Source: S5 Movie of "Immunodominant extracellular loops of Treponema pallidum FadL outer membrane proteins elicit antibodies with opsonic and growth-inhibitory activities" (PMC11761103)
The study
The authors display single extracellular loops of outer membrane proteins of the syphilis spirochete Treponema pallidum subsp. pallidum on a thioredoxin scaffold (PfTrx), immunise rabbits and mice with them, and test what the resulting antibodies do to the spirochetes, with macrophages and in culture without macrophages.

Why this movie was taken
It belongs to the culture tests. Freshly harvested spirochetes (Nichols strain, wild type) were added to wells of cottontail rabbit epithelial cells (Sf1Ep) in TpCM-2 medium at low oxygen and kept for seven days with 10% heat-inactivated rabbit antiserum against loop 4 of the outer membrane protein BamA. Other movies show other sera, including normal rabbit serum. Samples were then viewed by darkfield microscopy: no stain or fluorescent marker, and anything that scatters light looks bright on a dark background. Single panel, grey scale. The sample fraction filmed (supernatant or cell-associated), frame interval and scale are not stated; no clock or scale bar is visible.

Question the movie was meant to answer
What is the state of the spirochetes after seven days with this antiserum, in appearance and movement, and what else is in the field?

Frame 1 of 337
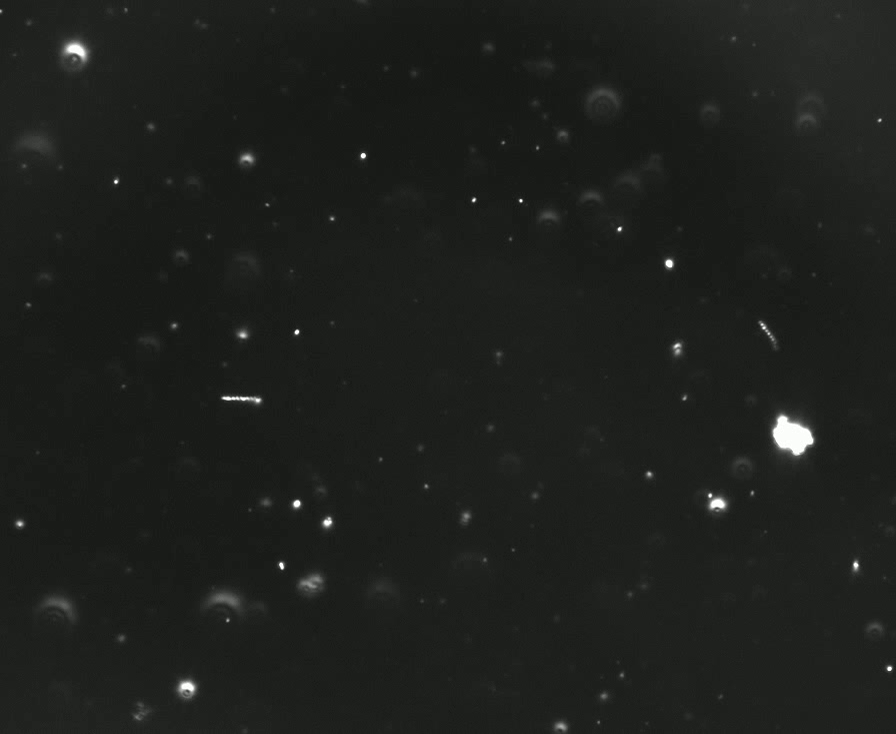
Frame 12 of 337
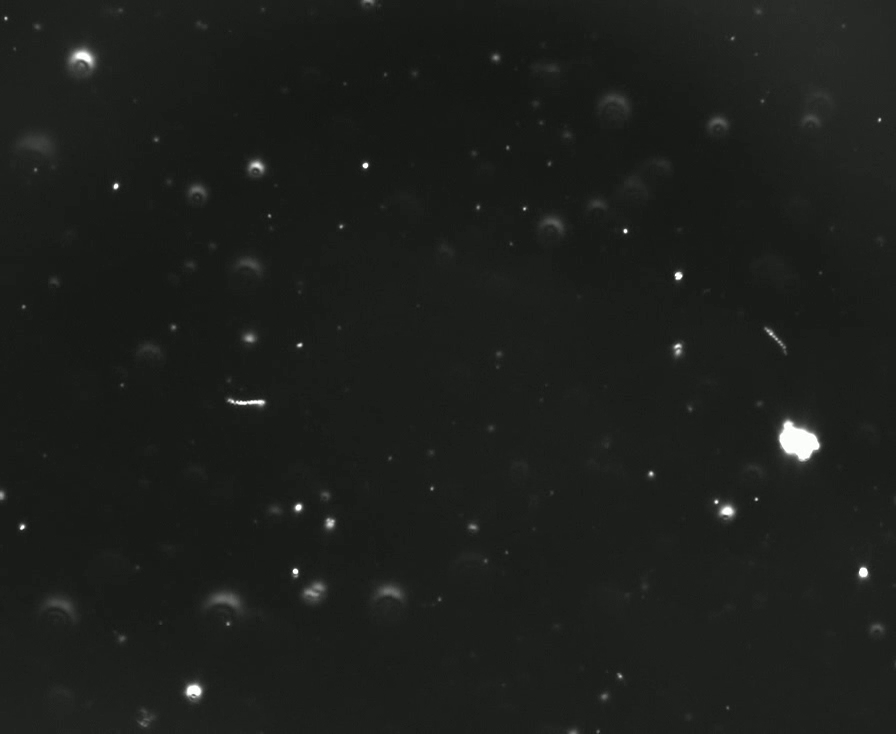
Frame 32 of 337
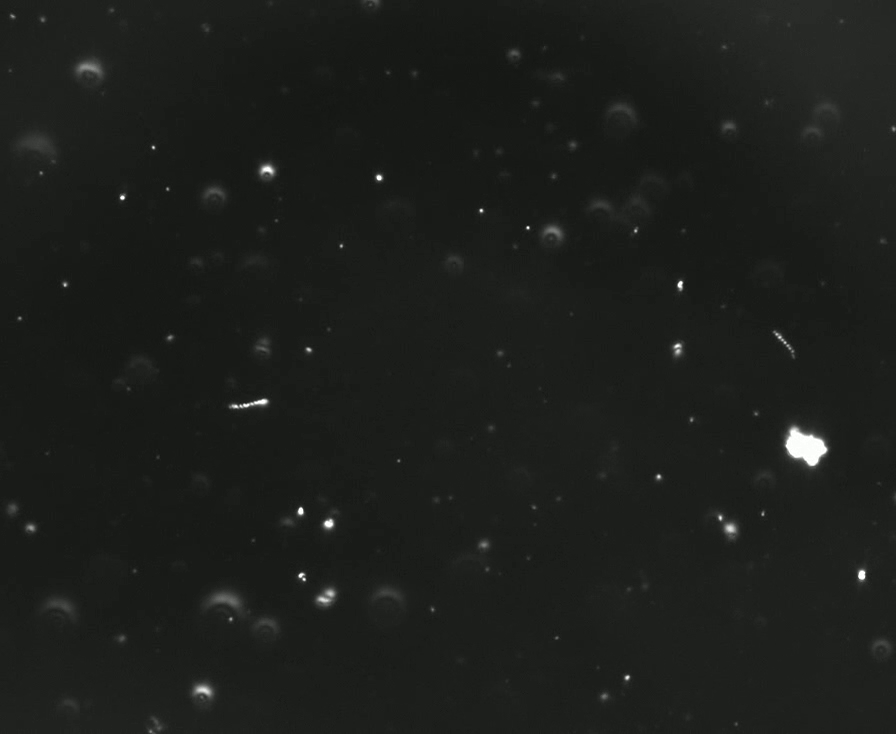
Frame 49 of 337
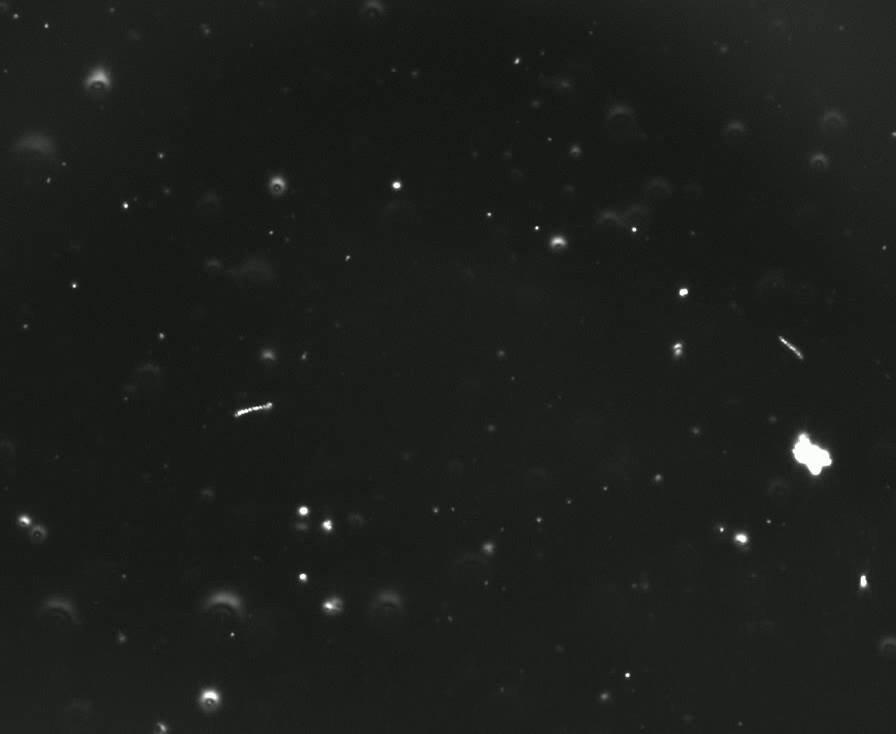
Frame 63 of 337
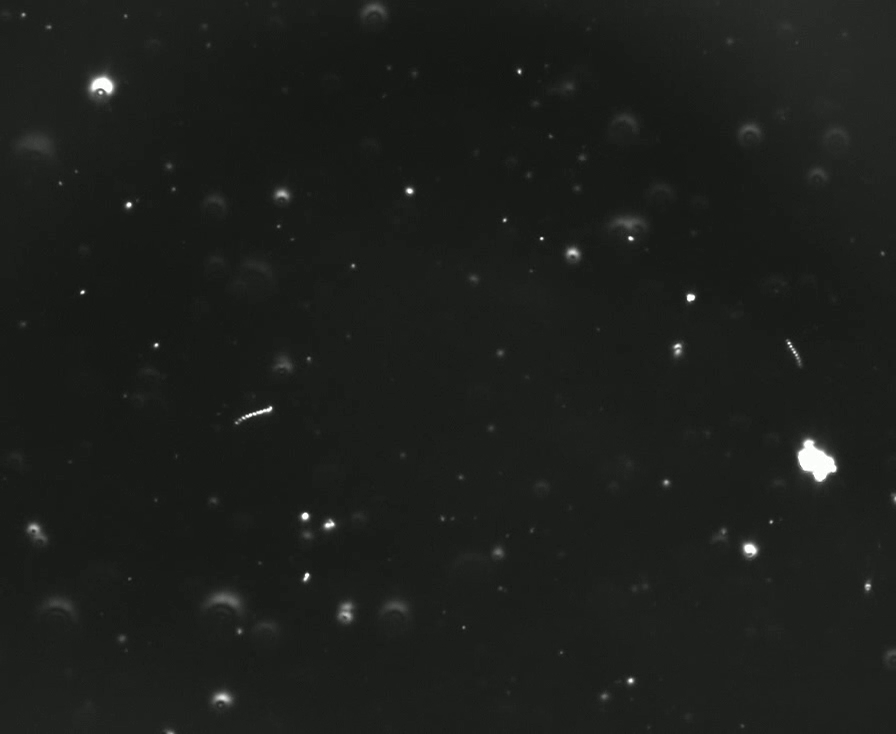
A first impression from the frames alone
This field appears to be the same preparation as the immune-rabbit-serum movie. The earlier comparison in the summary found that eleven of twelve fixed marks coincide with the other movie after one shift, and that it also shows two rigid spirochetes and a clump upstream on the same drift path. This movie alone shows only the stationary marks and steady drift needed for such a match. If it is correct, two serum conditions are illustrated by one preparation, so the movies are not independent. The pixels cannot tell which serum was present.

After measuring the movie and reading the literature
Two differently labelled movies show one slide
The movie labelled as spirochetes treated with BamA loop-4 antiserum and the movie labelled as immune rabbit serum show the same patch of the same slide (15 of 18 fixed marks coincide), probably with the same two spirochetes, so they are very unlikely to be independent pictures of two treatments.

The tests that would settle the cause, original file times and stage positions, cannot be run here. One test meant to prove that the moving objects are the same, a common time lag, did not come out cleanly.

The study uses S1 and S5 movies to show what immune rabbit serum and BamA loop-4 antiserum each do to Treponema pallidum in seven days. If both show one sample, these films illustrate only one of the sera.

Fixed specks sit on the glass while cells and debris drift past. The time-medians of S5 and S1 align by one translation of 70, 142 pixels (correlation 0.85). Fifteen of 18 S5 marks in the overlap fall within 4 pixels of an S1 mark, against at most two in about 3,000 random shifts, with no detectable rotation. A two-lobed speck has the same form in both. None of 14 other pairs among six movies gives more than three matches; this pair gives eleven in that test. Four of the paper's movies, S6-S9, remain unopened.

The marks are not on the camera: they do not match at zero shift, and the illumination stays put. Nor is it one clip posted twice, since position, focus and content differ.

Could the glass have been reloaded with a second sample? Two of two in-focus spirochetes argue against it. Their separation changes steadily from S1 into S5, with 35 pixels of mismatch across the gap (chance 0.0045). Lengths are 38.4 and 38.2 pixels for the right cell, 48.8 and 45.6 for the left. All displacements lie along the drift. Against this, implied lags run from 384 to 1273 frames, speeds differ between films, the clump's outline differs and one bright S1 mark is missing in S5. Free debris gave no usable test. Lengths vary widely elsewhere, so that match is modest.

I conclude that both films show the same place on one glass (97%), probably one sample (93%), and probably the same two cells (85%). How the labels arose, and which serum was present, is untested; a filing slip is only the simplest guess.

The paper does not mention it. It describes separate wells and cites the films separately. Fig 6A counts and S2 Table attachment (26% and 60% at the 10% dose) are separate measurements that this does not touch. A later paper finds membrane damage with each serum. No correction was found. This is a record-keeping matter of a known kind, not new biology.

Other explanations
(a) Dirt on camera or optics, or a different crop: excluded, marks do not match at zero shift and illumination does not move with them. Under 1%.
(b) Same glass or counting chamber emptied and reloaded with the second serum sample: would explain the marks and the speed changes. Against: 2 of 2 cells match in separation and roughly in length, no detectable rotation, same spot to 158 px. Not excluded; about 5%.
(c) Chance alignment: excluded, 15 matches against a maximum of 2 in about 3,000 random shifts.
(d) Same clip posted twice: excluded, stage position, focus and content differ.
(e) Same sample, but other cells carried in from upstream: not excluded, about 10%; the differing lags fit this. It leaves the same-slide conclusion intact.
(f) One mount meant to show both sera: Methods describe sera added to wells for seven days; no text supports it.

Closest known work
Nearest opened: PMC11761103 (the source), which shows S1 and S5 as two sera. Same films; what is left as new is that they share one slide. PMC12808356 (opened, passages on darkfield, movies, debris, motility and BamA ECL4): same kind of sera and culture, IRS and anti-BamA ECL4 measured separately, both inhibit growth and let propidium iodide in; supports each effect, and those passages do not discuss these films. PMC6591179 and PMC12505991 (not opened, abstracts only): image duplication as a known general problem; same kind of event, other data. PMC11708019 (not opened, abstract only): fluorescent T. pallidum tools.

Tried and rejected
Camera dirt (zero-shift match): nil. Illumination moving with the marks: no. 14 other movie pairs as negative control: no match. Clump outline as identity test: inconclusive, saturated and defocused. Left-cell S1 track in a check: captured by another object, replaced. One common lag for three objects: not obtained. Debris displacement vote: inconclusive, the frame offset biases it. Correlation peak alone: sparse marks give second peaks up to 0.60, so point matching was added.

